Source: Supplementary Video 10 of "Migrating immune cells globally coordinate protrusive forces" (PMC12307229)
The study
The authors film mouse dendritic cells, derived from immortalized haematopoietic progenitors and matured with LPS, moving through confining environments (collagen, agarose, microfluidic channels), and test how actin and its regulators behave there. DOCK8 is an exchange factor that activates the small GTPase Cdc42.

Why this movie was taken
To look at DOCK8 in cells passing a narrow site. Dock8−/− dendritic cells migrate in PDMS channels with a 1.7-μm-wide constriction at the entrance (left in the frame, channel outline drawn); the chemokine CCL19 is supplied at the far side. Top panel: control cells expressing GFP alone. Bottom panel: cells expressing DOCK8–GFP; it is black in the last frame supplied. GFP or DOCK8–GFP is shown in inverted contrast (darker = more signal); the caption also says "actin" for the lower panel, probably an error. Blue is Hoechst (nucleus). Widefield; methods for similar channel movies give one image per 60 s. A clock in minutes is printed (96 min in the last frame supplied). The movie opens with a title card. The scale bar length is not stated for the movie.

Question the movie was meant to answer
How are GFP alone and DOCK8–GFP distributed within cells as they move through a constricted channel?

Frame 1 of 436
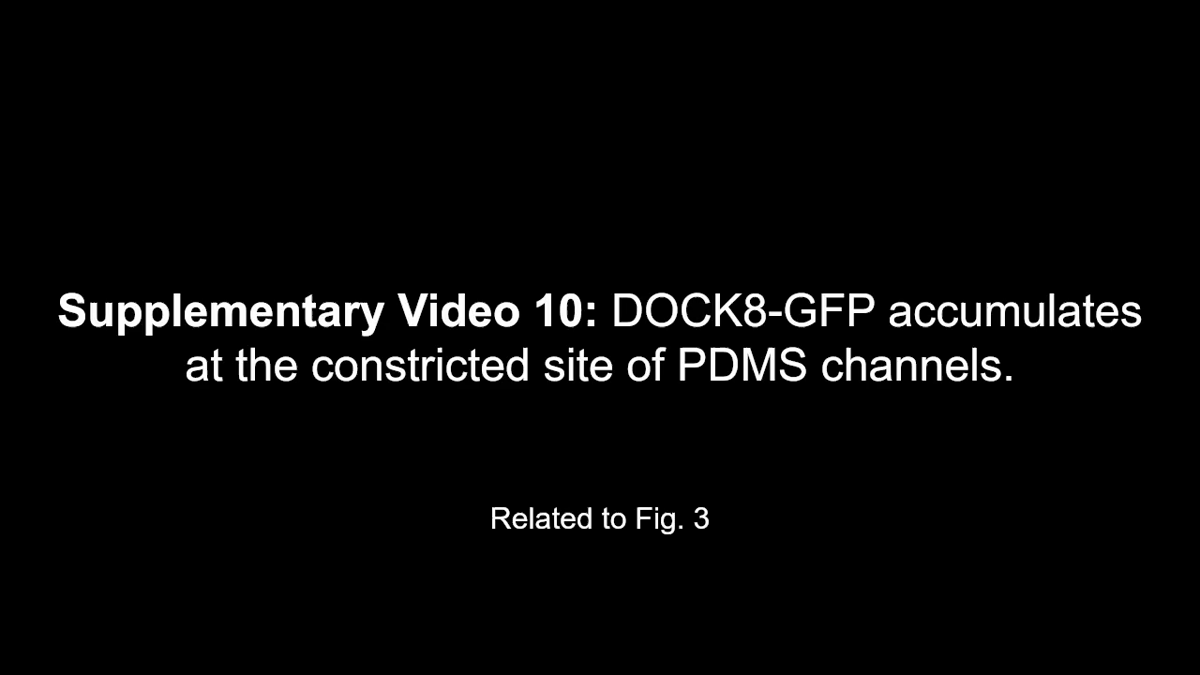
Mature dendritic cells crawl toward lymph nodes by following CCL19 through their receptor CCR7, and on the way they squeeze through gaps narrower than their nucleus. Their actin network does the pushing: it drives the front forward and, at pinched places, can probably also press outward against the walls to make room. DOCK8 loads Cdc42 with GTP, and active Cdc42 promotes branched actin assembly through WASp and Arp2/3. In other work, leukocytes lacking DOCK8 become entangled, stretch out and break apart in tight spaces, so the protein seems to link confinement to protective actin.

Here Dock8−/− cells must enter a channel through a 1.7-μm constriction, with the nucleus marked by Hoechst. Cells carrying DOCK8–GFP regain the missing protein in visible form, while cells with GFP alone remain deficient and show where free cytoplasmic protein goes. That control matters because widefield signal follows cell thickness: a true recruitment of DOCK8 should exceed what the local cytoplasm volume predicts.

No cell is visible yet, so the state of the system is unknown. The title card states that DOCK8–GFP accumulates at the constriction, which is the authors' conclusion and still has to be checked against the cells.

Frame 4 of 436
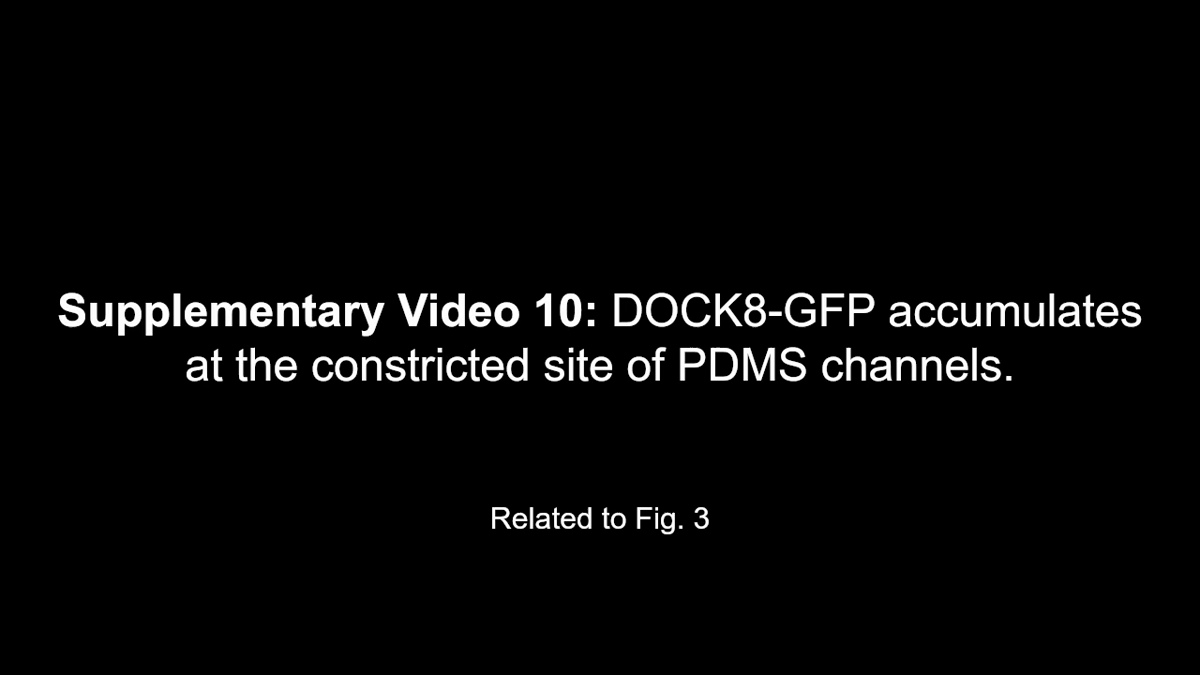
The dendritic cells are still out of view, since the title card simply continues, so this interval says nothing about how they migrate or where DOCK8 goes, and no experimental time can be assigned to it.

When cells do appear, the nucleus will be the useful landmark. It is usually the largest and stiffest part of a leukocyte, so its position at the 1.7-μm entrance tells which part of the cell is being squeezed. DOCK8–GFP that stays at the constriction while the nucleus and cell body move past would point to recruitment by local compression. Signal that travels along with the cell body would fit better with a pool carried inside the cell, or with cytoplasm that is merely thicker there. The cells with GFP alone should show how much of any pattern comes from thickness.

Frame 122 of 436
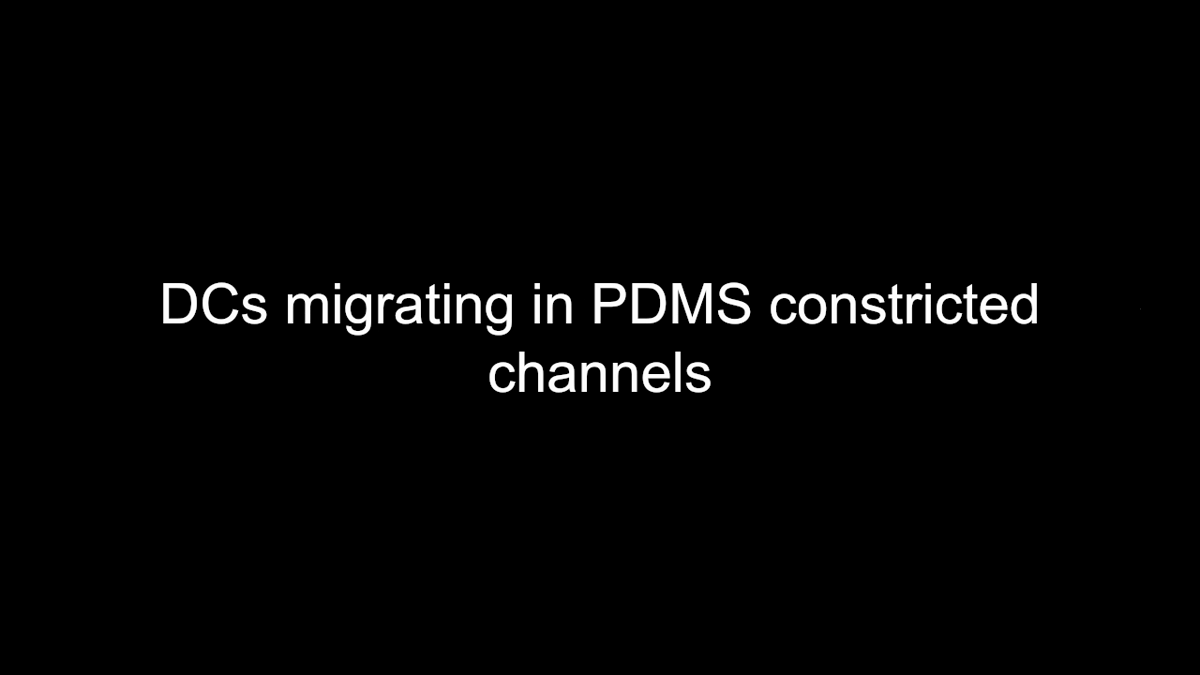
The dendritic cells are still not in view: a second title card, naming DCs migrating in constricted PDMS channels, has replaced the first, so this interval shows nothing of their migration or of where DOCK8 sits.

The card does name the geometry the cells will face, and this limits what they can do. In other work, dendritic cells in open or branching spaces send protrusions into several paths and use the nucleus as a gauge to choose the widest. In a straight channel with one narrow entrance that choice is largely gone, so a cell must either deform its nucleus and push through or stall and back out. All cells therefore probably meet compression at the same known place, which lets DOCK8–GFP and free GFP be compared at a fixed site. In immature dendritic cells, getting the nucleus through a 2-μm constriction needed Arp2/3, which built actin around the squeezed nucleus, and did not need myosin II, which mainly set speed (PMC4796365). That actin was attributed to Wave2, so passage here need not depend on DOCK8.

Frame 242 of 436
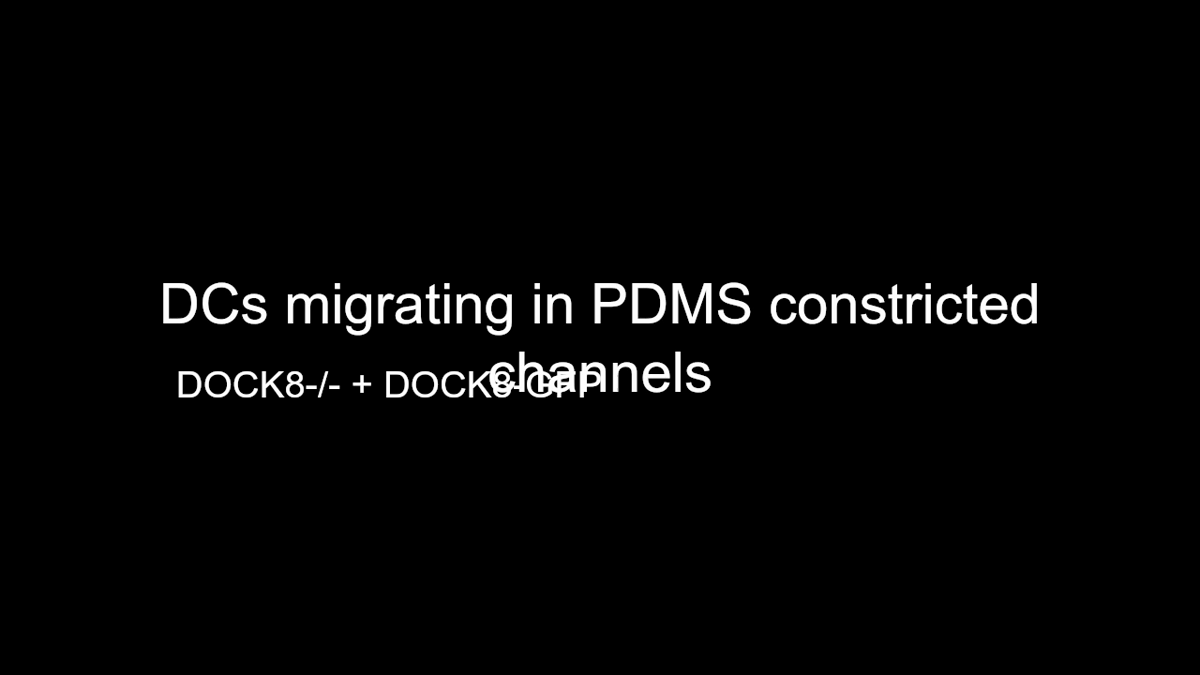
The dendritic cells are still out of view, so this interval shows nothing about their migration or about DOCK8. The only change is a label naming the DOCK8–GFP cells, Dock8−/− with the tagged protein added back, laid over the title card.

That genotype affects how any later signal can be read. With no endogenous DOCK8 to compete for binding sites, the tagged protein is the cell's only DOCK8, so its position should represent the whole pool. Its amount may still differ from normal, and overexpression could fill the cytoplasm and hide a small recruited fraction. DOCK8–GFP also reports where the exchange factor is, not whether it is loading Cdc42 there or whether actin follows. Even a clear build-up at the constriction would therefore leave local Cdc42 activation as an inference.

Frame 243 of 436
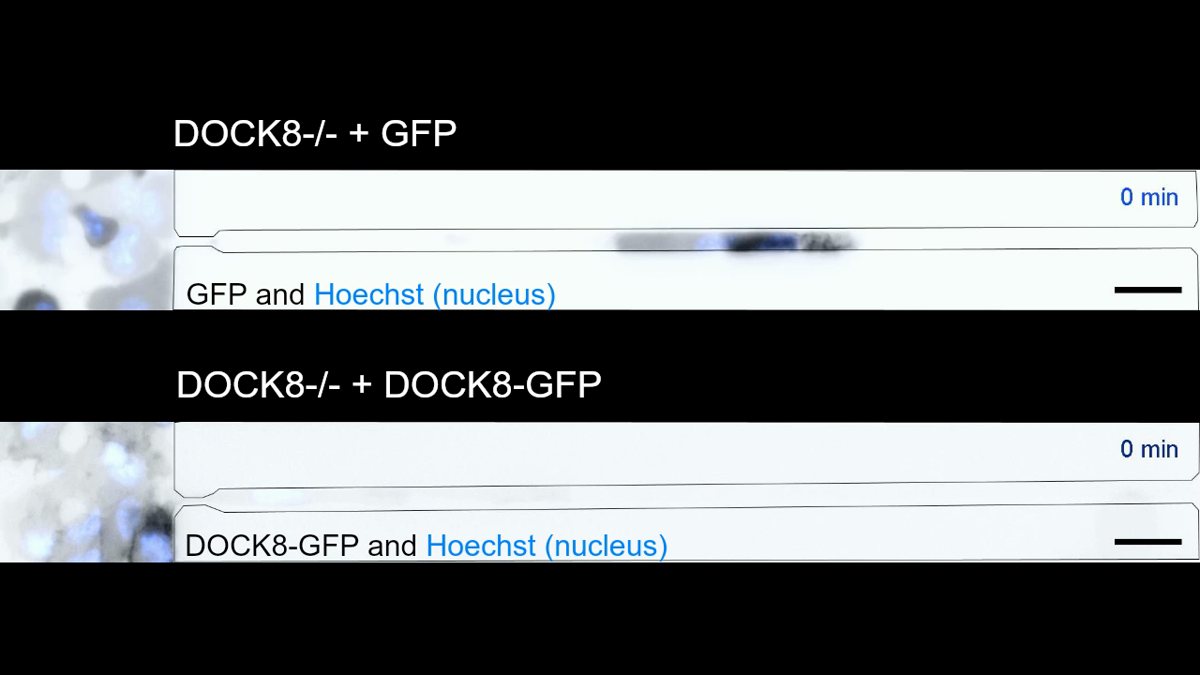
The dendritic cells now come into view at 0 min, and the GFP-only panel already has at least one cell, probably two in tandem, well past the constriction. They probably entered from the crowded loading side, toward CCL19, so a DOCK8-deficient cell can apparently get its nucleus through. Their passage itself was not filmed.

These cells plug the channel and stretch along it. Free GFP is strong around one nucleus, patchy toward the CCL19 side and much paler in the stretch behind, which has its own Hoechst signal. The pale part probably reflects lower expression in a second cell, and the patchiness may be a ruffled, vesicle-filled front. Free GFP can also diffuse into nuclei, whereas DOCK8–GFP is far too large to do so passively.

In the DOCK8–GFP panel, cells crowd before the entrance, including one strongly expressing cell beside it. The channel holds one barely expressing cell, with a faint nucleus already past the pore, and the constriction shows no DOCK8–GFP accumulation yet.

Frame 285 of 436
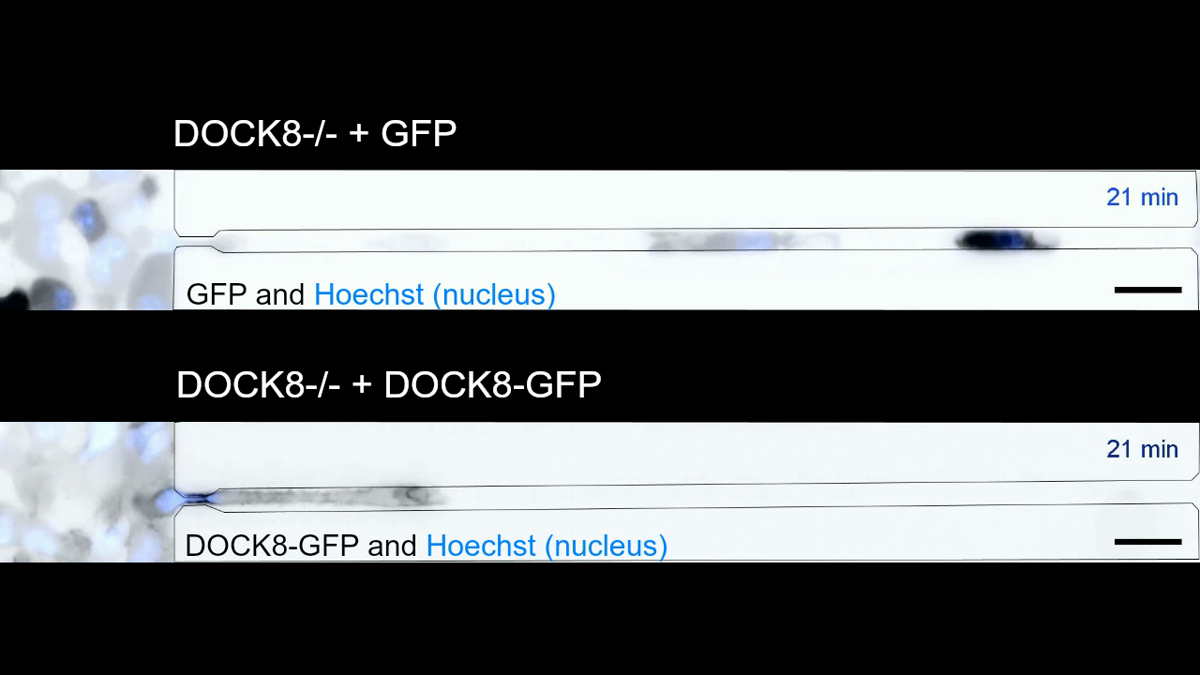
In the DOCK8–GFP panel, a dendritic cell now enters the constriction, with DOCK8 concentrated there before the nucleus arrives. By 3 min its front fills the pore with dense signal, which stays two to four times stronger than in the wider front beyond while that front advances until 9 min. The front then slips back, and at 12–13 min the pore holds only a pale neck, with DOCK8 gathered on either side of it, so the build-up is reversible. The pore is dense again by 15 min, the front lengthens, and by 20–21 min the squeezed nucleus lies in the pore with DOCK8–GFP along its flanks. A narrowing should not brighten thickness-based signal, so recruitment to the compressed region is likely, perhaps to build actin that pushes against the walls. Cytoplasm squeezed beside the nucleus could explain the late flanks. A barely expressing cell ahead of it runs steadily on toward CCL19.

The GFP-only cells separate, confirming two cells: both advance for about 12 min, then slip back; the leader recovers after 18 min while the follower retreats. At their pore a third, barely expressing cell extends and withdraws its front, and its dim nucleus presses on the entrance from 16 min. Free GFP is paler in this pore than just beyond, a weak control given its low expression.

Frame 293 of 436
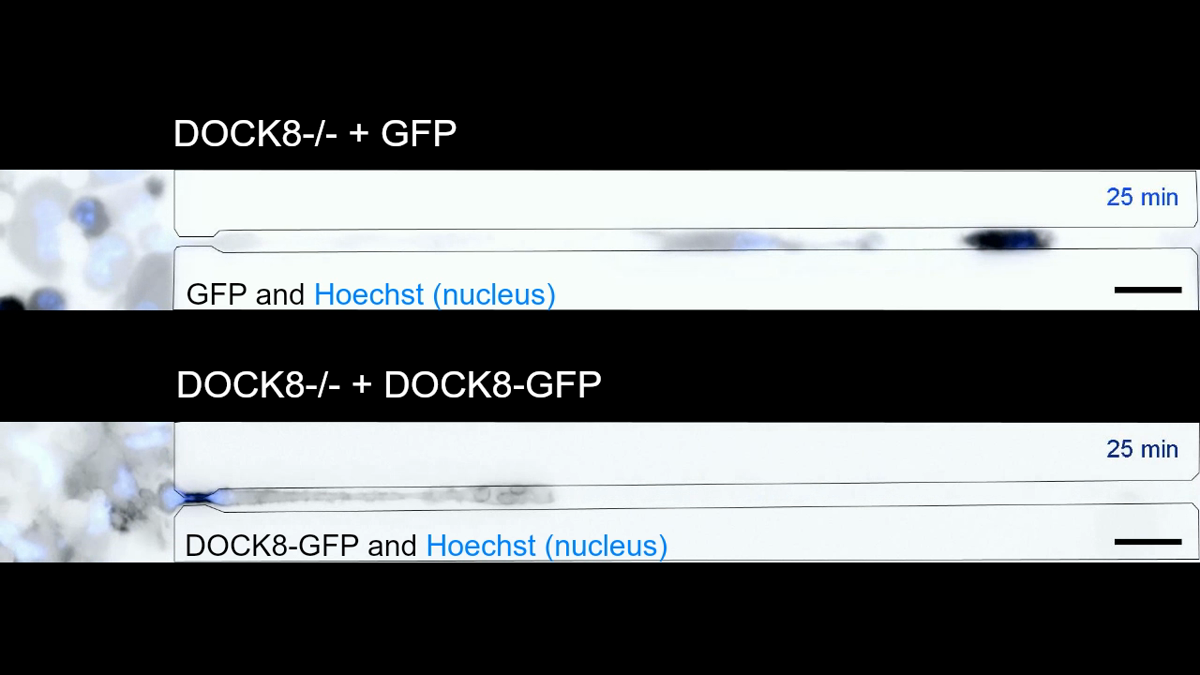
The DOCK8–GFP cell is now wedging its nucleus through the pore, with DOCK8 staying at the pinched site while the front pulls away. From 22 min a small nuclear lobe emerges on the CCL19 side, the outer lobe shrinks slightly, and the nucleus becomes an hourglass. DOCK8–GFP first lines its waist and by 25 min looks dense across it, though overlapping Hoechst makes the centre hard to read. The flank signal now exceeds that in the wider cytoplasm ahead, so displaced cytoplasm alone is an unlikely explanation. Compression probably holds DOCK8 there, where it could promote Cdc42-driven actin that pushes against the walls; neither is labelled.

The front advances steadily, carrying ring-like structures that may be macropinosomes, so leading-edge extension continues while the nucleus creeps.

The GFP-only leader holds its position and becomes more compact, while the follower sends a thin process forward without moving its nucleus. At their pore the third, barely expressing cell keeps its dim nucleus pressed on the entrance while its front shrinks back. At 22–24 min its free GFP is slightly stronger in the pore than in the thinned front, so an emptied front can mimic enrichment, though this signal is near background.

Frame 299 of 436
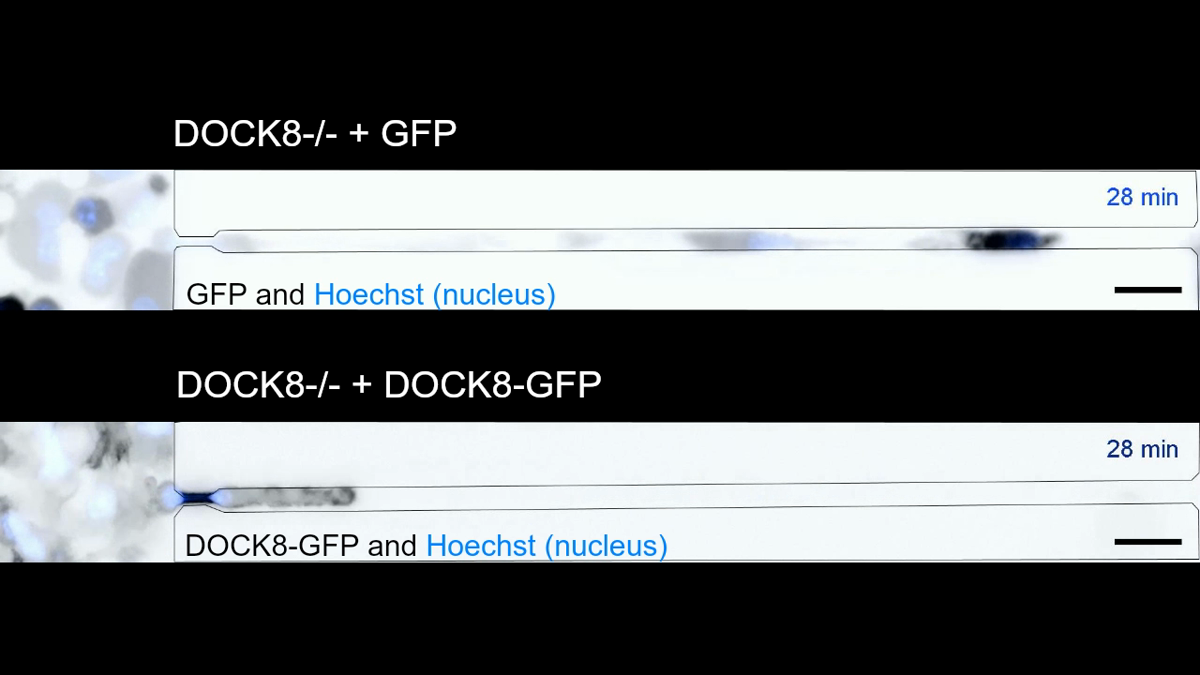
The DOCK8–GFP cell abruptly pulls back its front while its nucleus stays wedged, so the site of DOCK8 accumulation is uncoupled from leading-edge extension. The front holds its reach until 26 min, then loses more than half its length beyond the pore by 28 min. The hourglass nucleus shows no net advance, and DOCK8–GFP stays dense around its waist. A pool carried by the advancing front should have shifted with it, so this favours retention by local compression, though signal inside the waist still overlaps Hoechst.

The shortened front carries stronger DOCK8–GFP along its edges and tip, which may partly reflect packing into a thicker protrusion. Retraction is probably driven by myosin II contraction, lost adhesion or a competing protrusion. DOCK8-rich ruffles outside do shift past the cell's rear, but may belong to a neighbour.

The GFP-only leader stays in place, while the follower briefly extends a rearward process. At their pore the third cell's dim nucleus now threads through, as a thin Hoechst strand at 27–28 min. Free GFP is near background around that strand and stronger in the front just beyond, without the build-up DOCK8 shows, although Hoechst may mask some of it.

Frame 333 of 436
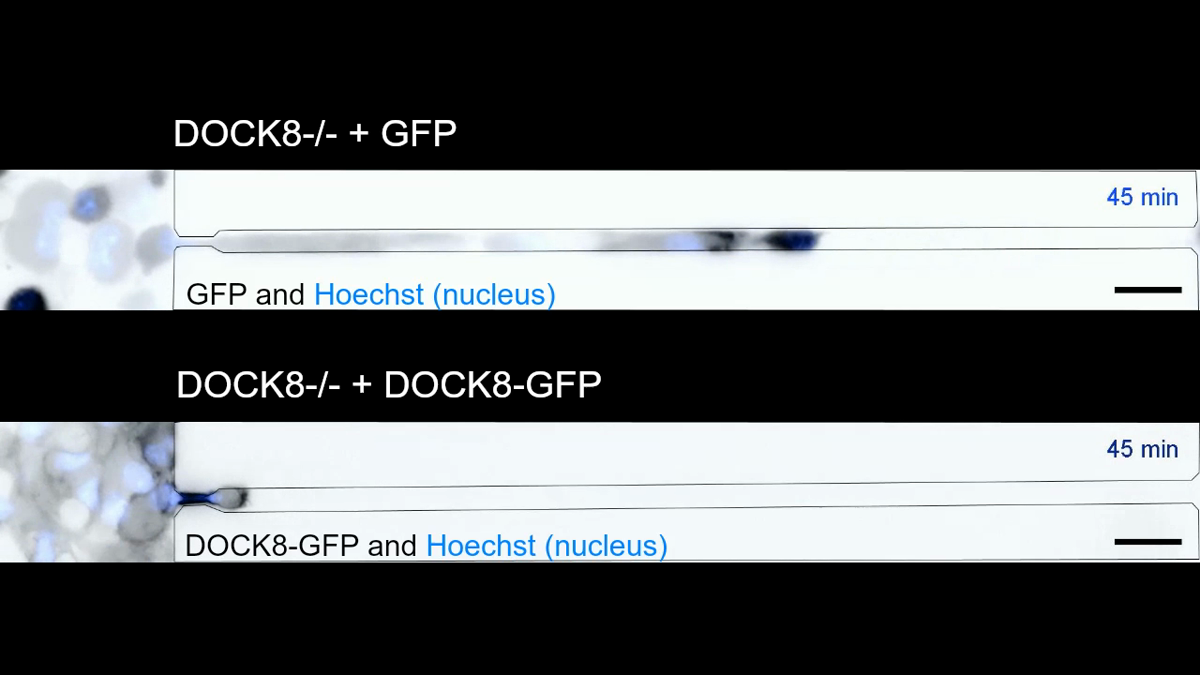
The wedged DOCK8–GFP cell keeps withdrawing its front until only a stub remains beyond the pore by 39 min, yet DOCK8 stays dense at the pinched site for the whole interval. This supports retention that needs no extending front. It also shows that DOCK8 recruitment does not guarantee passage, since the nucleus even slips back slightly. The shrinking stub becomes about as DOCK8-dense as the waist around 36–39 min, so retraction can concentrate DOCK8 too.

The GFP-only leader extends briefly at 31 min, then reverses from about 34 min: its front collapses and it crawls back toward the entrance behind a new ruffled front, nucleus trailing, meeting the follower by 45 min. Such repolarisation may reflect a shallow or locally consumed CCL19 gradient. Contact could contribute, because a thin process of the follower reaches toward the leader's rear before the turn.

A better control now appears. The third GFP-only nucleus emerges from the pore at 29–30 min and moves on, so a DOCK8-deficient cell has passed. A brighter GFP-only cell then fills the pore from about 34 min. At 41–42 min, before its nucleus enters, free GFP there is about half as strong as in the channel beyond, as thickness predicts. From 43 min its nucleus pushes a thin strand into the pore.

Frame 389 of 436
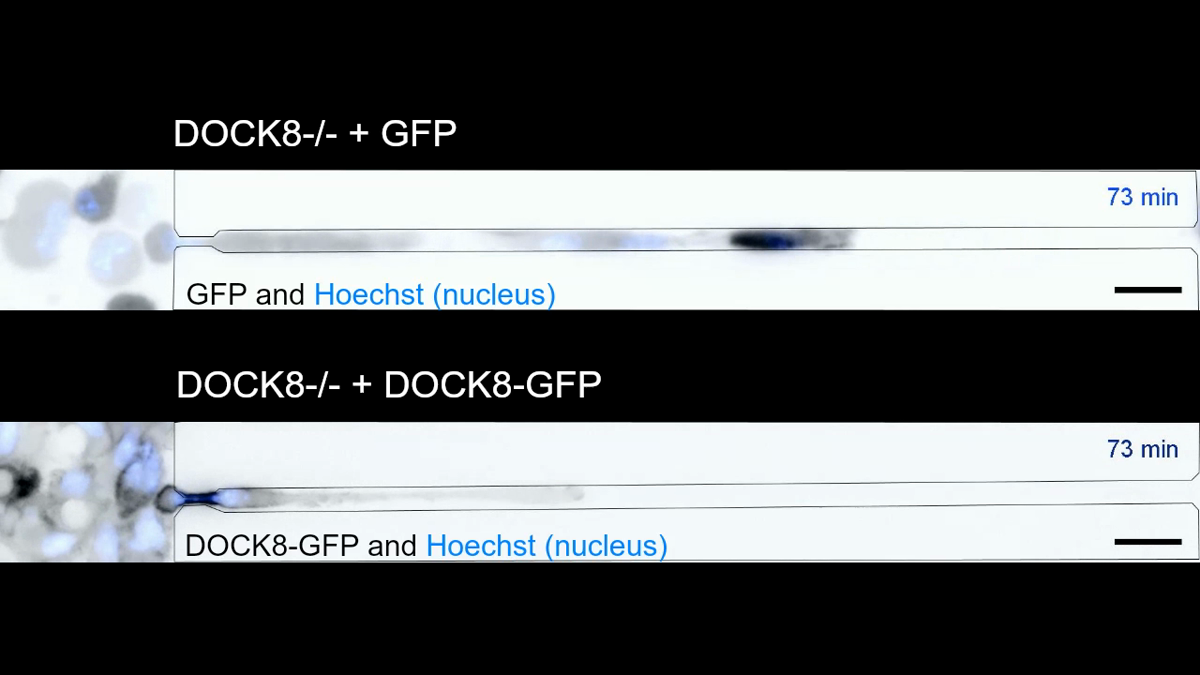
The DOCK8–GFP cell restarts its passage, and its nucleus now makes real headway. After a short pause it sends out a new front by 54 min, which partly withdraws at 59–61 min and from 67 min grows into a long, pale, ragged process. Meanwhile the outer nuclear lobe and surrounding cell body shrink as a lobe grows beyond the pore, so nuclear volume is being pushed or pulled through, perhaps by pressure from the rear, traction from the front, or actin around the waist. DOCK8–GFP stays dense at the waist throughout while the front dilutes, strengthening the case for retention by compression; a thinner rim also marks the rear.

The GFP-only pore now offers a matched state: a DOCK8-deficient nucleus stays wedged there for the whole interval, bulging outside with a thin Hoechst strand through the gap. Free GFP stays weak around that strand, clearly below the cytoplasm beyond, unlike DOCK8–GFP. Hoechst may mask some GFP, and expression is low.

The GFP-only leader turns back toward CCL19, extends an irregular process by 54 min and slips back until 68 min. A faint tip ahead looks separate but shows a thin strand at 68–69 min and merges with the front by 72 min, so it was probably tethered. The third nucleus approaches the retreating follower.

